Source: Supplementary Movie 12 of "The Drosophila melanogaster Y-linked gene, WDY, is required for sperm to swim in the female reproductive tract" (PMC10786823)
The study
The authors use CRISPR to make deletion alleles of WDY, a gene on the Drosophila melanogaster Y chromosome, and compare sperm from mutant and control males in several regions of the male and female reproductive tracts.

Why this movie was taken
It is one of a set of paired control and mutant recordings, one pair per region. This one shows sperm from WDY mutant males in the uterus of a mated female; the tract was dissected about 1 h after the start of mating and mounted in PBS, with spacers to avoid compressing the tissue. Sperm heads carry Protamine-GFP (bright, shown in grey); tails are not labelled. Single panel, fluorescence only, made by recording the preview window of an Echo Revolve microscope and converted to 60 frames per second. Many successive frames are duplicates (about 59 of 301 are distinct). No clock or scale bar is printed. Whole-tissue movement can also shift the heads.

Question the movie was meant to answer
How, if at all, do the heads of WDY mutant sperm move within the uterus?

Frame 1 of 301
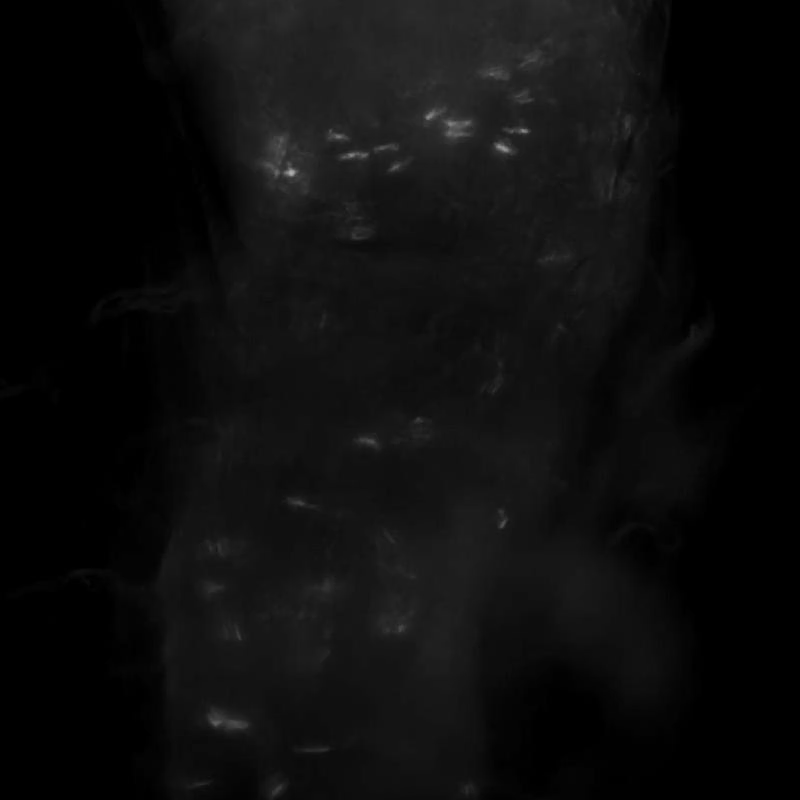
The uterus of this mated female holds sperm from a WDY mutant male, so transfer has occurred and at least these cells remain in the lumen about 1 h after mating began. Each bright sliver is a sperm nucleus, where Protamine-GFP marks the compacted chromatin; the faint tissue glow outlines the uterus.

A *D. melanogaster* sperm is nearly 2 mm long, almost all of it unlabelled tail. From other work, dynein motors slide the axoneme's microtubules to bend the tail, and these bends, helped by uterine contractions, bring sperm to the seminal receptacle and spermathecae for storage. A head therefore reports only indirectly on its tail: active bending should drag or swing it independently of its neighbours, whereas contraction should shift heads and wall together. The experiment asks which of these occurs without functional WDY.

A few dozen heads are spread along the organ, singly or in small groups. Most in the densest group lie crosswise to the uterus's long axis, probably following coiled or folded tails. Some appear as faint parallel pairs, which could be adjacent sperm or one moving head blended across exposures. Slender heads suggest compact nuclei, but a single frame cannot show whether the tails are beating.

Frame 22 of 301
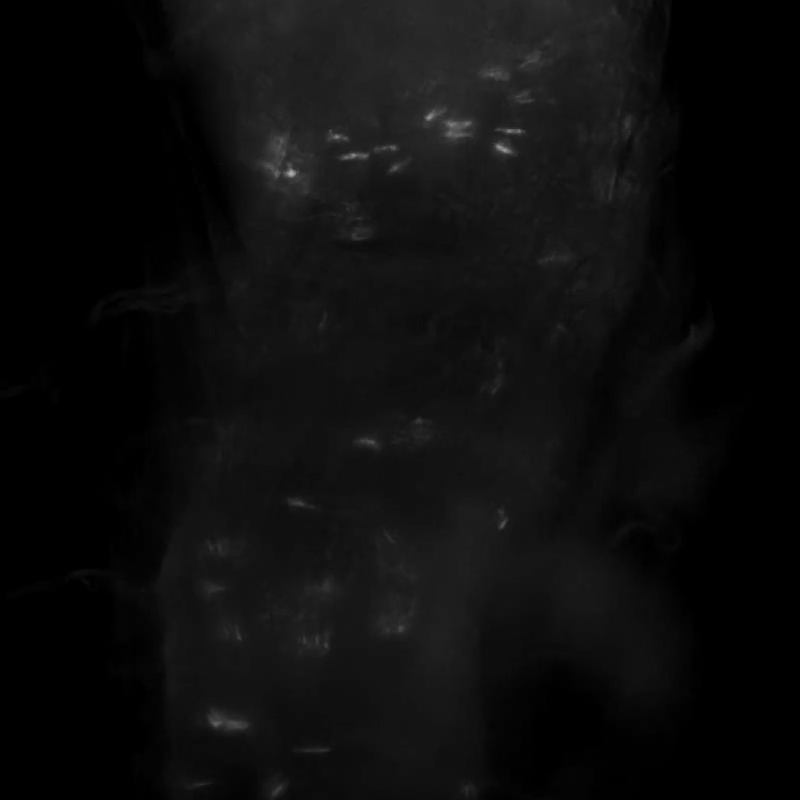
Most WDY mutant sperm heads hold their place over this interval, about a third of a second of playback, and the uterine wall is still too, so no contraction is carrying the sperm along. The clearest change is local. In the part of the uterus with fainter, scattered heads, a row of short parallel Protamine-GFP streaks appears late and quite abruptly, while neighbouring heads do not shift. Because the tissue stays put, this probably reflects a sperm moving or turning into focus, perhaps pulled by an unlabelled tail. The whole row is only about as long as one head, and stationary heads nearby show similar comb-like streaks. It is therefore probably a single head whose light is broken up by banded tissue, perhaps wall muscle, although several short aligned heads cannot be ruled out.

In the densest group, one head slides about a quarter of its own length toward the close parallel pair, beside an unmoved neighbour. These two cells hint at independent movement, without showing sustained beating. The pair persists unchanged, which favours two adjacent sperm over a blended moving head.

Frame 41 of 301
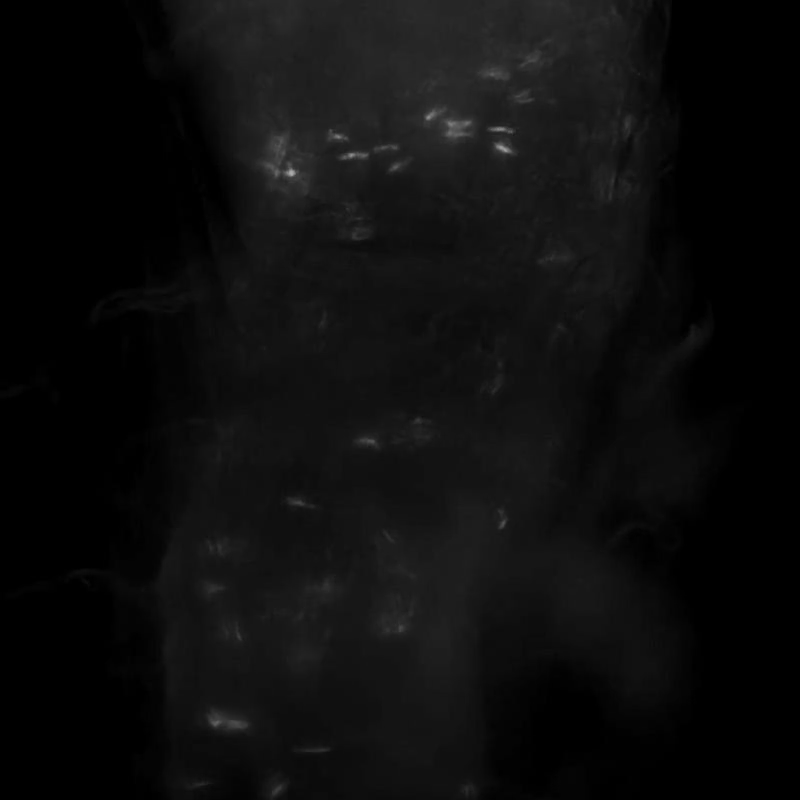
At least two mutant sperm heads move independently of the uterus in this interval, while most heads and the wall stay still. In the dense group, one head keeps sliding along its own length, advancing steadily by roughly a quarter to a third of a head length toward the close parallel pair. The head beside it does not move, so neither contraction nor drift of the whole tissue explains the slide. A pull or push from its own unlabelled tail is the likely cause, although local flow or a tug from a tangled tail remains possible.

The row of short streaks that had appeared among the scattered heads now blurs, shifts slightly along the uterus and fades within a few distinct images, leaving only haze. The streaks fade together, as expected if they are one head seen through banded tissue and now leaving the focal plane, though several heads moving as a unit would look alike. Some mutant sperm therefore probably retain tail activity, but no head makes a long journey here.

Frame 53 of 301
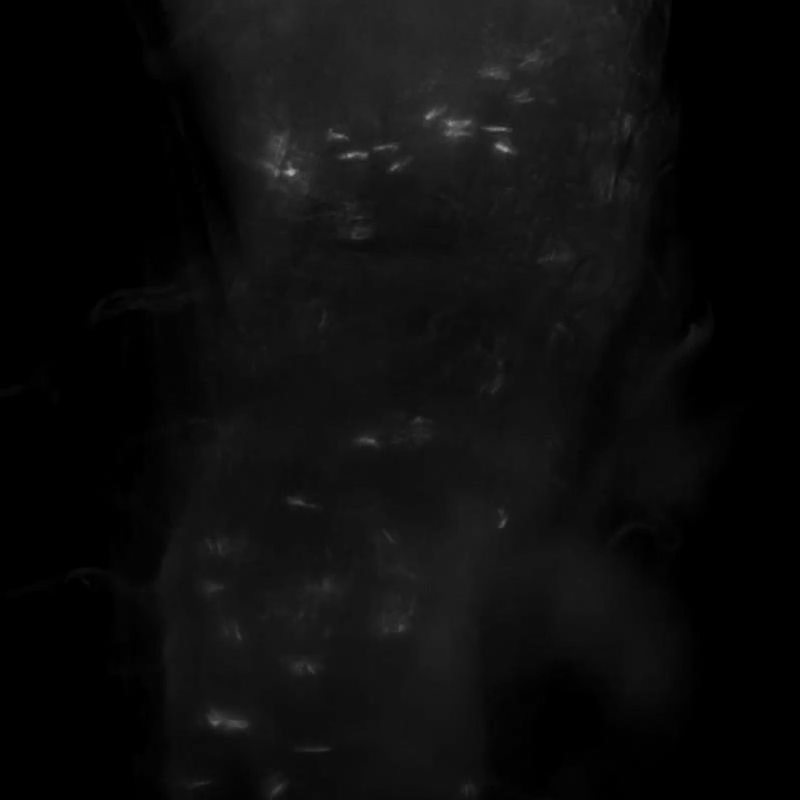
A sperm comes back into focus among the scattered heads, probably the one that had just faded, so at least one mutant head is still moving. The haze gathers into a compact patch and then sharpens abruptly into short, slanted Protamine-GFP streaks, while neighbouring heads and the wall stay put. The streaks now lie nearly one head length farther along the uterus than the first row did, so the cell has probably travelled along the organ as well as moved in depth. A bend or pull of its own tail would explain both, but the two sightings could be different sperm, and an unlabelled neighbouring tail could be tugging it. One reappearance does not establish a rhythm.

In the dense group, the sliding head creeps a little further toward the parallel pair, while the head beside it remains fixed. Continued motion in one direction suggests a sustained pull or push along the cell. Both cases show local mobility without substantial travel through the uterus; most heads remain stationary.

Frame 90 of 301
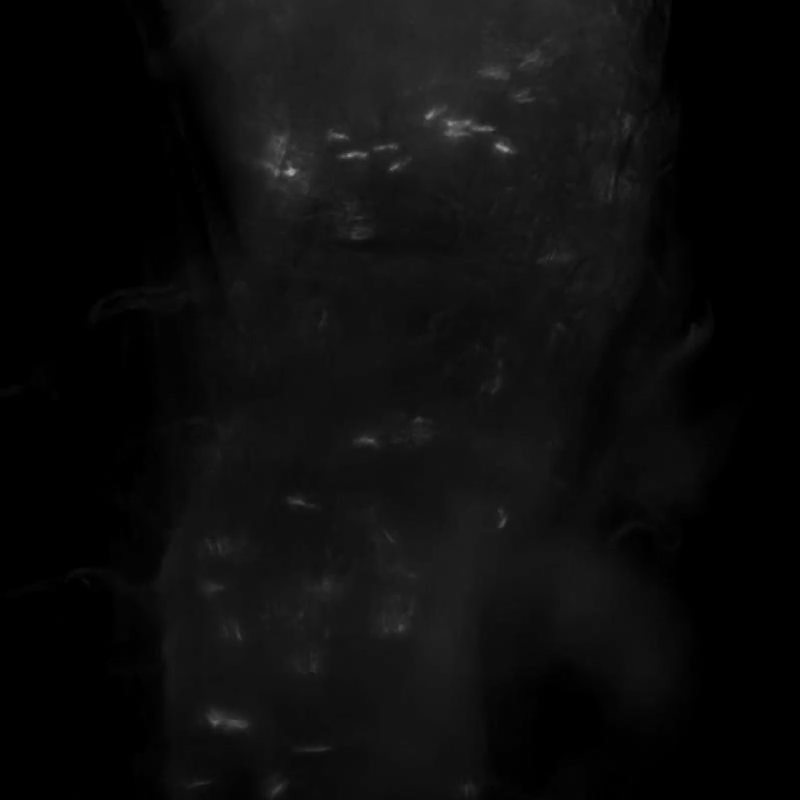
One WDY mutant sperm in the dense group is now clearly travelling independently of its neighbours. Its head slides about another half head length, a little faster over the later part of the interval, until its leading tip meets or overlaps the close parallel pair. The pair and the other neighbour stay fixed, so a contraction or broad fluid flow is an unlikely cause. Movement along the head's own axis fits a tail that is pushing or reeling it in along the cell's path; a tangled neighbouring tail could also tug it. In other work, nearly all *Drosophila* sperm in the female tract move tail first, with the head trailing (PMC3098850), so being towed by the tail is the likelier reading, although the unlabelled tail leaves this untested here.

Among the scattered heads, the sperm that had returned to focus holds nearly steady, then dims late to thin, lengthwise streaks, probably moving in depth again. This second fading supports repeated movement but not a regular beat. Most other heads stay nearly stationary, so any tail activity is producing little net transport.

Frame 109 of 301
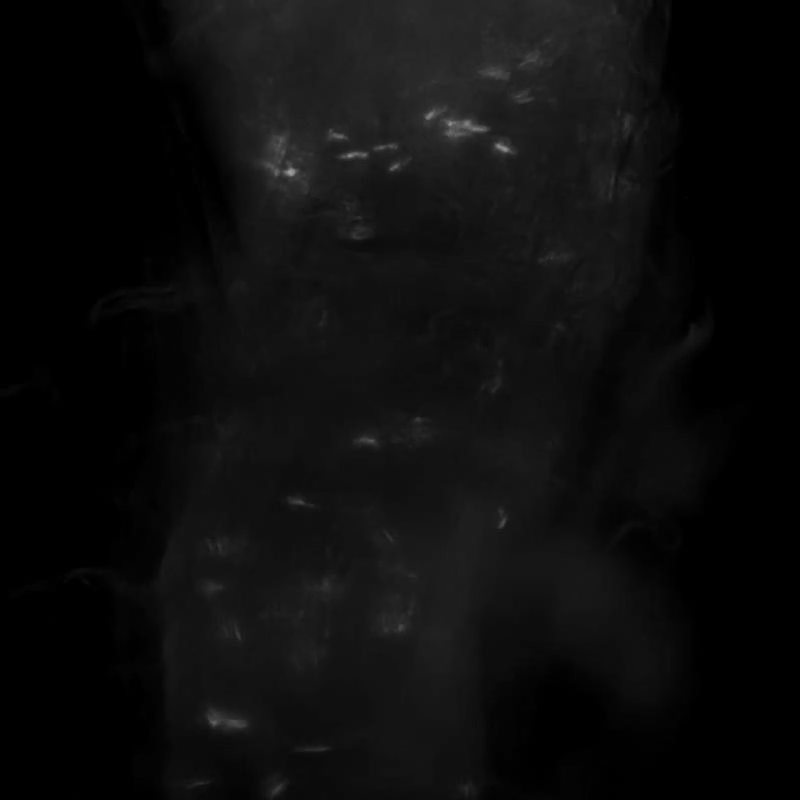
The travelling WDY mutant sperm in the dense group keeps advancing at nearly its earlier pace. Its head slides about a fifth of a head length further in the same direction and now overlaps the close parallel pair so far that the three are hard to separate. Neither member of the pair visibly shifts, so the mobile head is probably passing above, below or between them rather than pushing them aside. Meeting the pair has not clearly slowed it, which suggests that these neighbours add little drag and that the pull along its path is sustained, whether from its own tail or from an entangled one.

Among the scattered heads, the thin lengthwise streaks hold through the first half of the interval, then fade to haze. This continues the earlier dimming and fits a head moving out of focus, but still shows no regular beat. The wall and most heads stay put, so movement remains confined to a few sperm with little net transport.

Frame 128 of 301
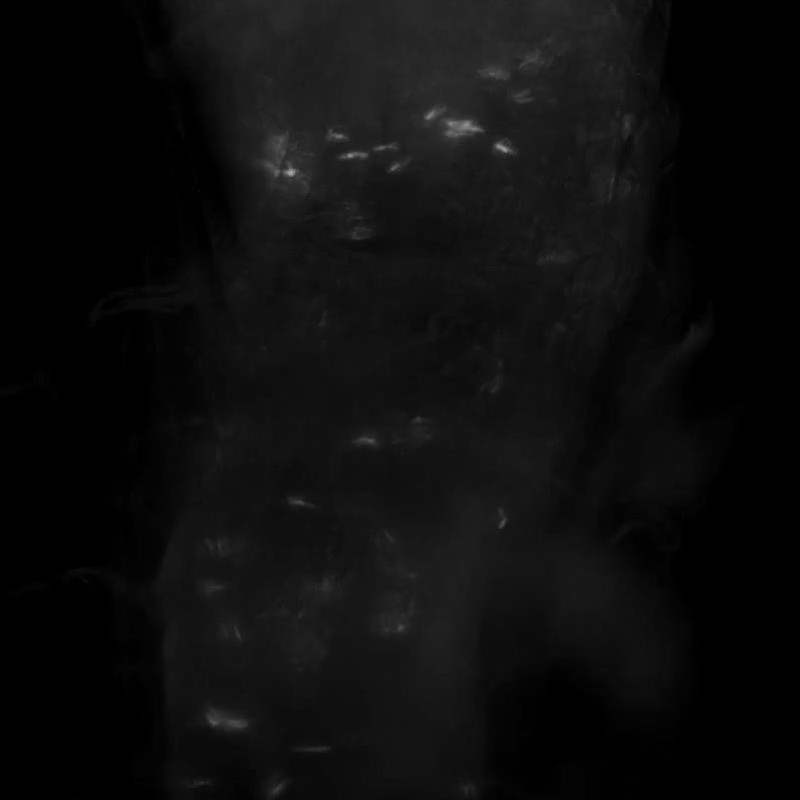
The travelling WDY mutant sperm in the dense group is still sliding the same way, slowly. Its head draws in by perhaps another fifth of a head length, so its trailing tip projects less beyond the parallel pair, and the three nuclei now look like one compact cluster. The neighbours on either side stay fixed, so the cell is still moving independently of the tissue. The pair again shows no clear displacement, which supports the mobile head slipping past at a slightly different depth. This slow, one-way creep fits a head drawn along by its own tail, although a pull from an entangled neighbour would look the same.

Among the scattered heads, the mobile sperm remains out of focus as a haze that becomes more diffuse, with no return this time; its earlier reappearance therefore still does not amount to a regular beat. Nearly all other heads and the wall are still. Movement remains limited to very few cells, but static heads do not prove that their unlabelled tails are inactive.

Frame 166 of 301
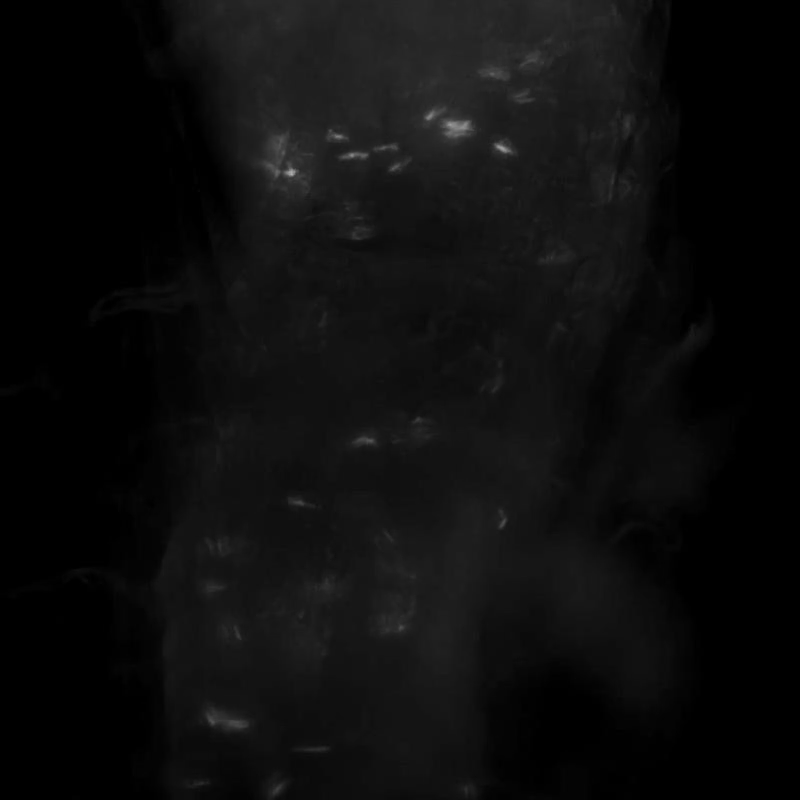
The travelling WDY mutant sperm in the dense group has drawn level with the parallel pair. Its head slides nearly half a head length in the same direction. The tip that projected beyond the pair is now largely withdrawn, leaving one short, bright cluster of Protamine-GFP in which the three nuclei can no longer be told apart. The nearest separate heads and the wall do not shift, so this is still movement of one cell rather than of the tissue.

The interval is about twice as long as the previous one and the slide is more than twice as far, so the cell is keeping its pace, if anything slightly faster, while it passes its neighbours. Sustained force from its own tail fits this best; a steady tug from a neighbour remains possible.

Near mid-uterus, an arched head that had been still lets one end dip very slightly at the close of the interval. Among the scattered heads, the sperm that had faded stays a diffuse haze with no clear return, so its earlier reappearance looks more like an irregular excursion than part of a steady beat. Nearly all other heads hold their positions, and no sperm makes substantial progress along the uterus.

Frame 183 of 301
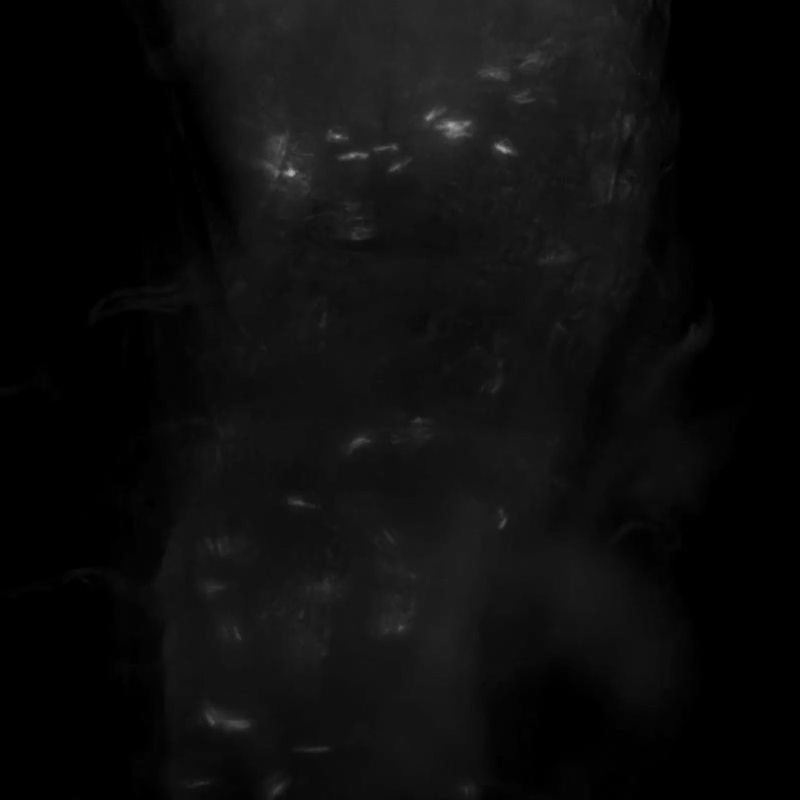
A further WDY mutant sperm now moves clearly. Near the middle of the uterus, a gently arched head that had lain almost crosswise swings by about twenty degrees, one end dipping toward the scattered heads while the opposite end draws in behind it. The nucleus is thus sliding round a bend as well as turning, and has moved about a fifth of its length. The faint head beside it and the wall stay put, so this is not a contraction. A tail drawing the head along a curved path would explain both movements, although a tug from an entangled tail would look similar. The arch may be flexing of the slender nucleus along that curve, or its tilt in depth.

In the dense group, the travelling sperm makes its quickest advance so far, about a third of a head length, and its leading tip emerges past the parallel pair toward the next fixed head. This supports slipping by rather than jamming against the pair.

The mobile sperm among the scattered heads remains a haze, and most other heads hold position. Movement is therefore still local and uneven between cells, with little net transport.

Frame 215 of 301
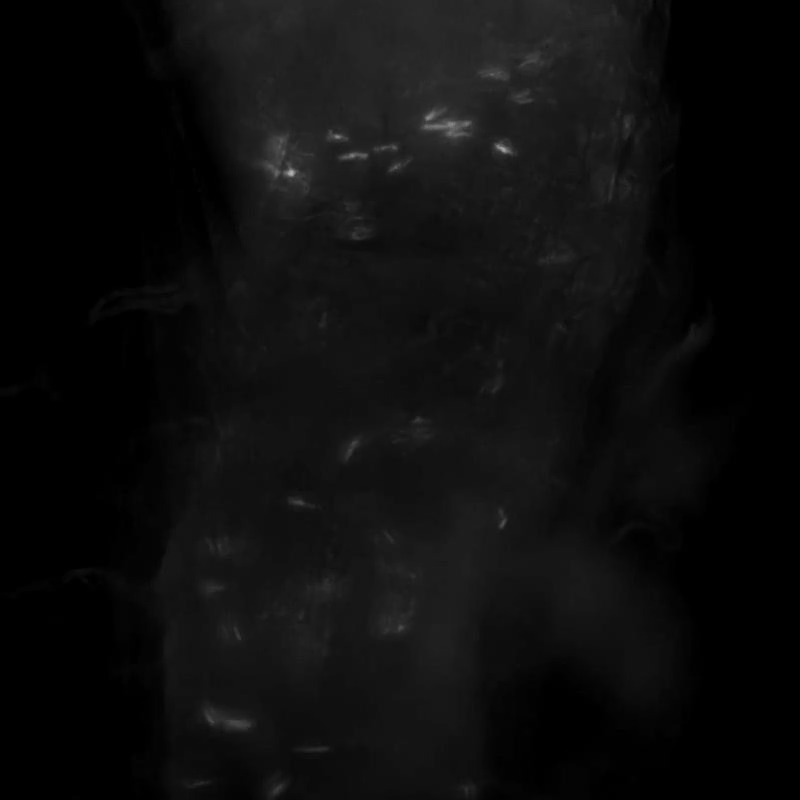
The travelling WDY mutant sperm in the dense group has slipped past the parallel pair and is emerging on the far side. Its head advances nearly half a head length at a fairly even pace, and its leading tip now reaches roughly three quarters of a head length beyond the pair, alongside the next fixed head. The merged Protamine-GFP cluster opens into separate parallel streaks again with the pair still in place, so this cell was not jammed. Such even, one-way sliding fits a tail drawing the head along its path, though a neighbour's steady tug remains possible.

Near mid-uterus, the other moving head continues round its bend, becoming much steeper and straighter while its faint neighbour stays still. One end leads toward the scattered heads and the other follows, so the arch was probably the nucleus or its path curving, and the head is now past the curve. It has not swung back, so there is no evidence of a beat.

In the lower uterus, the two heads of a bright, close group part very slightly, each along its own axis. The wall and nearly all other heads remain stationary.

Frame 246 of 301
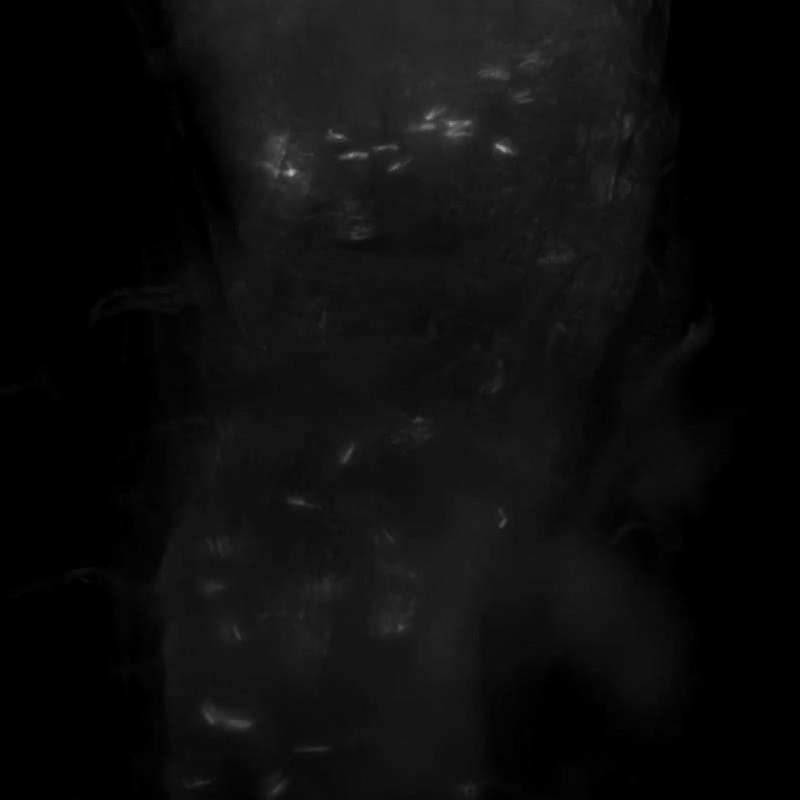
The travelling WDY mutant sperm has cleared the parallel pair completely. Its head slides roughly another half head length in the same direction, fairly steadily, and a dark gap opens between its trailing tip and the pair. It now lies alongside the slanted fixed head. The pair is left as two distinct nuclei in their original place, which confirms that the mobile cell slipped past without dragging them. One-way movement, by now over more than three head lengths, past neighbours that stay put, is best explained by sustained force from its own tail. A steady pull from an entangled tail is still possible. The head also looks dimmer and softer, so it may be leaving the focal plane.

Near mid-uterus, the other moving head has stopped turning and slides about a quarter of its length along its new axis, toward the scattered heads. Turning first and then following the new direction fits a head drawn round a bend by a tail, its own or an entangled one, better than a nucleus pivoting in place. It also looks shorter, probably from tilt in depth. The wall and almost all other heads hold still, so movement remains an exception among these mutant cells.

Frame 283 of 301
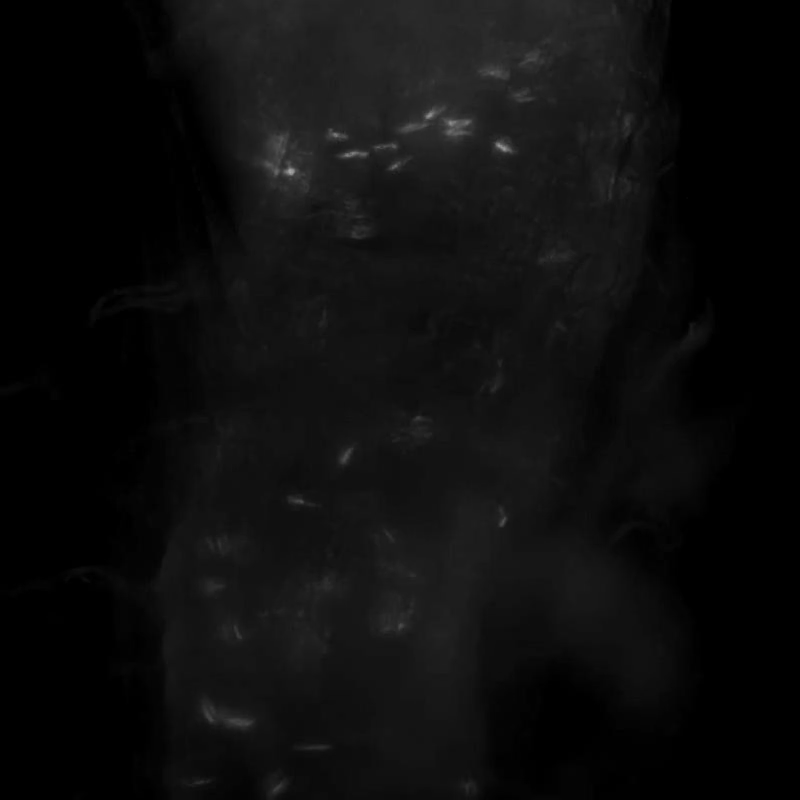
The travelling WDY mutant sperm is still moving, but it has slowed. Its head slides only about a third of a head length further from the parallel pair, mostly in small steps, and tilts by a few degrees away from crosswise, remaining much less slanted than the fixed head beside it. Because the pair and that neighbour stay put, the slight rotation belongs to this cell and not to the uterus. The head is probably following a gentle curve in its own tail's path, or being steered by the tails packed around it; a slackening pull from an entangled tail would also fit. It stays soft in outline, consistent with lying slightly out of the focal plane.

The head that had rounded the bend near mid-uterus now nearly holds its place and orientation, without swinging back, so its movement looks like a single excursion and not part of a beat. In the lower uterus, the bright pair of heads parts a little further, the steeper one easing away along its own axis. This is slight, but more than the tiny shift of the tissue, so a slow pull on one of these cells is probable. No other head clearly moves, and none makes appreciable progress along the uterus.

